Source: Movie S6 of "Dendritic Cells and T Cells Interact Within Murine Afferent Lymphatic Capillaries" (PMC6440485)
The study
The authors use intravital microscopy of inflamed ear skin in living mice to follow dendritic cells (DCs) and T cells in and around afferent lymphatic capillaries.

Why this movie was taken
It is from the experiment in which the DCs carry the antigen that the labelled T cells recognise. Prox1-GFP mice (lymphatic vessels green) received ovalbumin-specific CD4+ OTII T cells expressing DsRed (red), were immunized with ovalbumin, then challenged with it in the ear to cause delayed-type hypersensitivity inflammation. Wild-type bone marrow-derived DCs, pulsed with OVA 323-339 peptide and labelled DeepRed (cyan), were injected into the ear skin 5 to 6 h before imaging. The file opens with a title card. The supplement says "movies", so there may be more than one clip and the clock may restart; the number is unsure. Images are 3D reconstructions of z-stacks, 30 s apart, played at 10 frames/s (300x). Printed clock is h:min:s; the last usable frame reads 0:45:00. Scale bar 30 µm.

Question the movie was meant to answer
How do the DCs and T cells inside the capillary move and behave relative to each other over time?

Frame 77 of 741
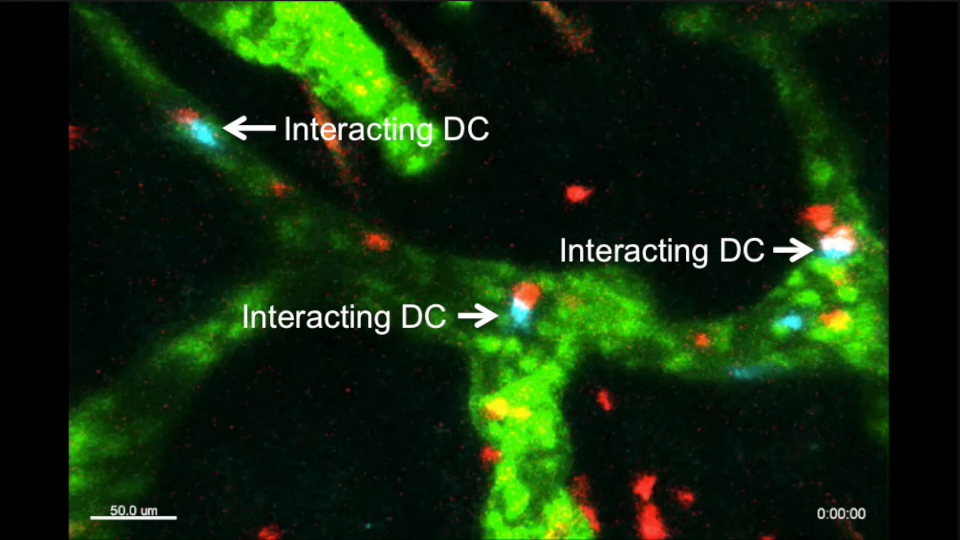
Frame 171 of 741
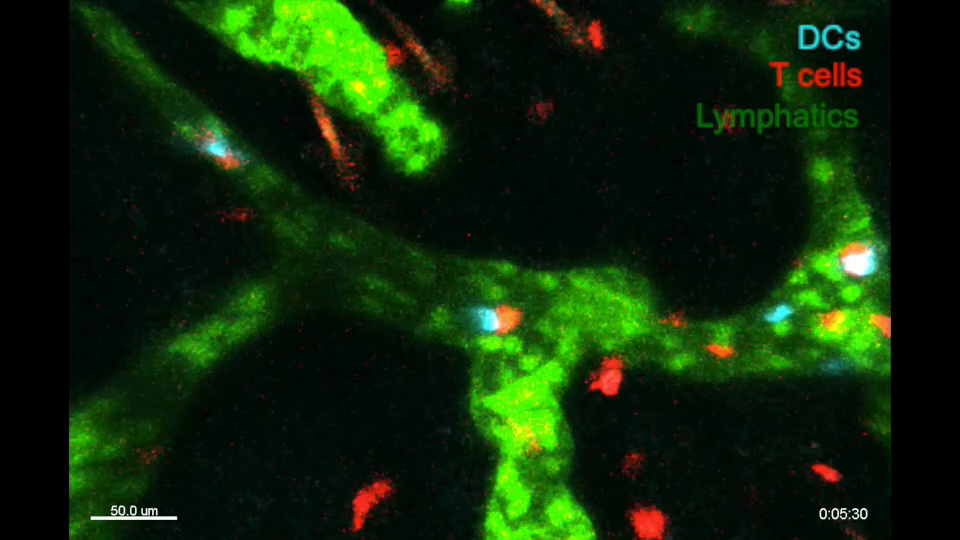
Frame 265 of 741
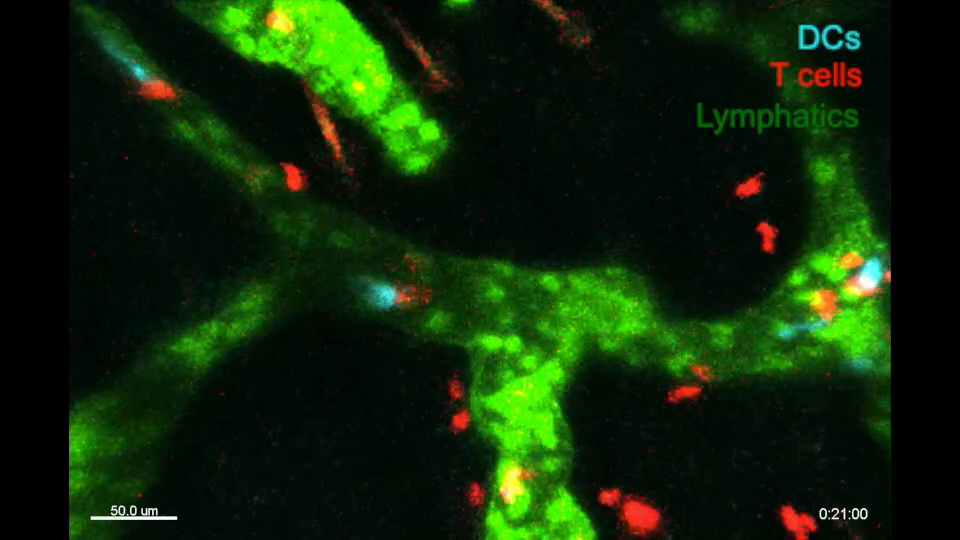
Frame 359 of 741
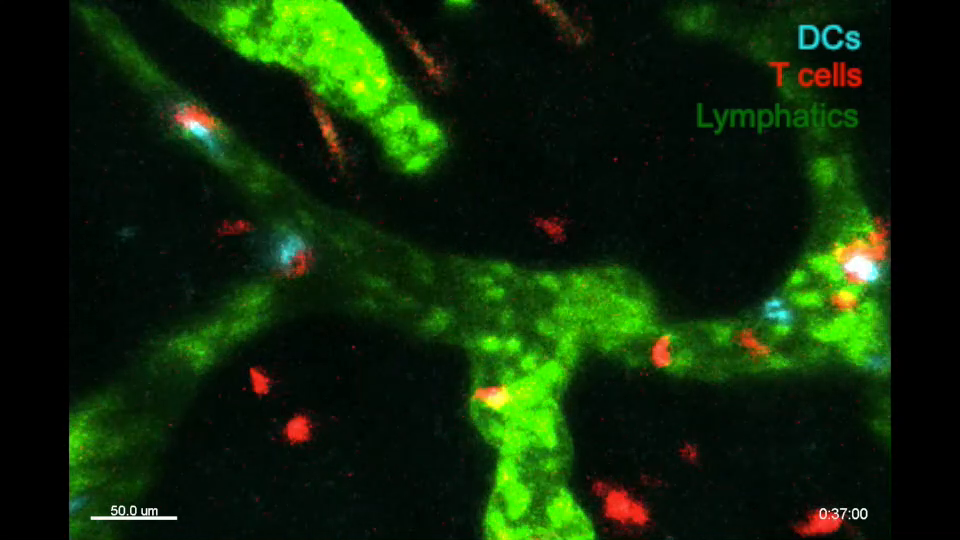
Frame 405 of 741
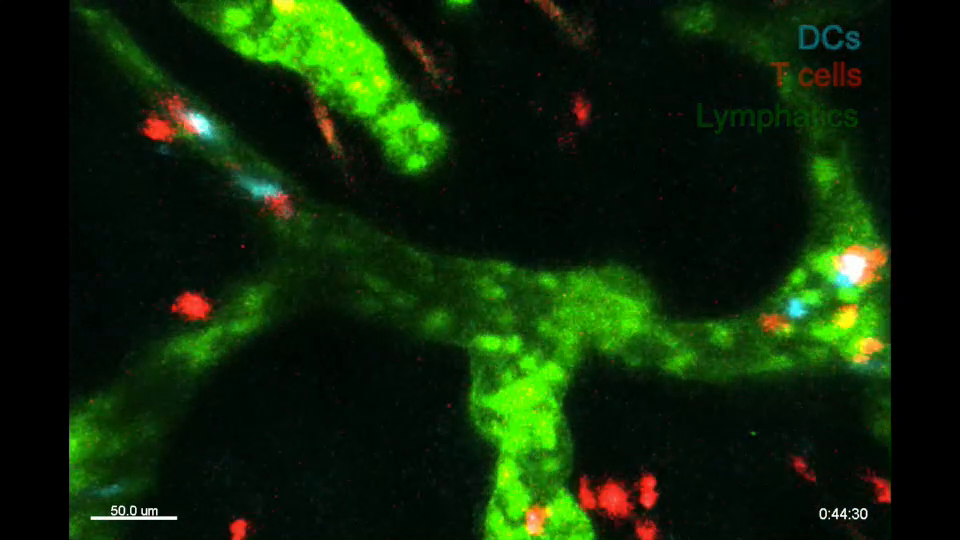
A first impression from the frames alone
A DC and T cell migrate inside the capillary as a mobile pair for at least 44 min, with the T cell mostly at the DC's rear. Frames show T-cell signal against this DC at every sampled time from 0:00:00 to 0:44:30 while the DC crawls, nearly stops and crawls again. In lymph nodes recognition usually arrests T cells (established). Here the contact lasts although the DC keeps moving, so stable contact does not need a stationary pair. It is inference that one T cell is kept throughout, because other T cells pass close at about 20 and 38 to 43 min. It is also inference that peptide recognition holds them, because there are no peptide-free DCs here.

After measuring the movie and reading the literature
A T cell rides behind a crawling dendritic cell
Inside a skin lymph vessel one dendritic cell crawls for 45 minutes with a T cell touching its back, a lasting contact that the source paper already shows and measures; the position at the back does not hold as a general rule in the paper's other movies.

The first reader saw one dendritic cell and one T cell travel together inside a lymphatic capillary for at least 44 minutes, with the T cell mostly at the back. For this one pair the pixels agree. The clip holds 91 real volumes at 30 s. The DC was tracked in all 91. T-cell signal touched it in 91 of 91 at a permissive threshold; at a strict one, where this dim T cell breaks up, gaps appear in 12. The pair advanced 167 um net, slowed to about 1.5 um/min at the fork, then sped up. The T cell was behind in 83-88 of 87-91 moving volumes, and in 83 or 84 with 1 in front on a recount. With identical settings the tracker finds 11-14 clear separations in Movie S5 and none here.

The rear T cell stays visible while others pass, so one partner throughout is likely, but a swap within 30 s cannot be excluded, and there is one centroid jump at frame 389.

The wider claim, that lasting contact does not need stationary cells, is the paper's own result. Figure 3B is this very pair. Figure 3 gives the group data: 61% of contacts beyond 30 min for pulsed wild-type DCs, 17% for pulsed DCs lacking MHCII, and a modest slowing. That recognition holds this pair is inferred from the group; nothing in the movie tests it, and an unpulsed pair in S5 also stayed together for many minutes.

The passages I read do not mention the rear position. I tested whether it is general, and it is not. For it: in the same clip, another DC reverses once and its T cell moves to the new rear; in S5 clip 1, 26-29 contact volumes are rear, 6-9 side, 4 front. Against it: S5 clip 2 shows no bias, about 20 rear, 14-19 side, 14-20 front; S6 clip 2 is mixed, 18, 12 and 6; and in S7, also drawn in Figure 4B, a T cell sits on the lower side of a DC that drifts slowly downwards. So three DCs show it and three do not. Persistent crawling could be the difference, but that is a guess.

The nearest related paper opened, PMC5775504, separates durable contact from a stable synapse in vitro. I found no paper on the T cell's place on a crawling DC, in a limited search. The finding is real and already in the source paper; the unreported remainder is one clear example with mixed support elsewhere.

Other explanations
1. Partner replacement hidden in projection: about 15%; rear body remains visible among passing cells, jump at frame 389 speaks for some caution. 
2. Overlay at different depths: <5%; both cells turn the same corner over 167 um net. 
3. T cell follows the DC, or adheres without cognate antigen: about 20%; an unpulsed pair in S5 clip 1 also stays together for many minutes, and the paper's Figure 2E has 4% of WT contacts >30 min without pulsing. 
4. T cell pushes the DC: <5%, not testable. 
5. Channel bleed-through: <2%; red body is spatially separate from cyan. 
6. Rear position is chance for a pair sharing a one-way path: not excluded, since positions are autocorrelated and other DCs show no bias.

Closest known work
Nearest: PMC6440485 (source paper, opened): same pair, same conclusion; what is left is only the T cell's position on the DC. 
PMC8161367 (opened, passages): same group's review; longer contacts with cognate antigen; nothing on position found. 
PMC5775504 (opened, passages): durable T-cell contacts without a stable synapse, in vitro on fixed spots; here the presenting cell moves. 
PMC6682365 (opened, passages): stable OTII conjugates with migratory pulsed BM-DCs in lymph nodes; naive T cells, other compartment. 
PMC6743022 (abstract only). 
From memory, not tested: B cells leading helper T cells as motile conjugates (Okada et al. 2005); the id tried was not in the open collection and two searches did not find it.

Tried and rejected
A general rear rule independent of antigen, held in my first version: narrowed after S5 clip 2 (no bias) and S7 (T in front) were checked. 
Upper-left DC as an automatic sample: 45 rear, 6 side, 0 front (midpoint, 4 min) but 53/3/4 (DC, 4 min), 34/3/5 (DC, 6 min) and 28/5/5 (midpoint, 6 min); 6 volumes lost at the image edge and two T cells involved, so only the reversal is used. 
S6 clip 2 starting DCs (23/5/6 and 15/3/7 rear/side/front): the two tracks become identical from about frame 519-533, so not independent. 
S5 clip 1 gave 65 distinct frames, so its timing is approximate. S7 was judged by eye only. One script failed.

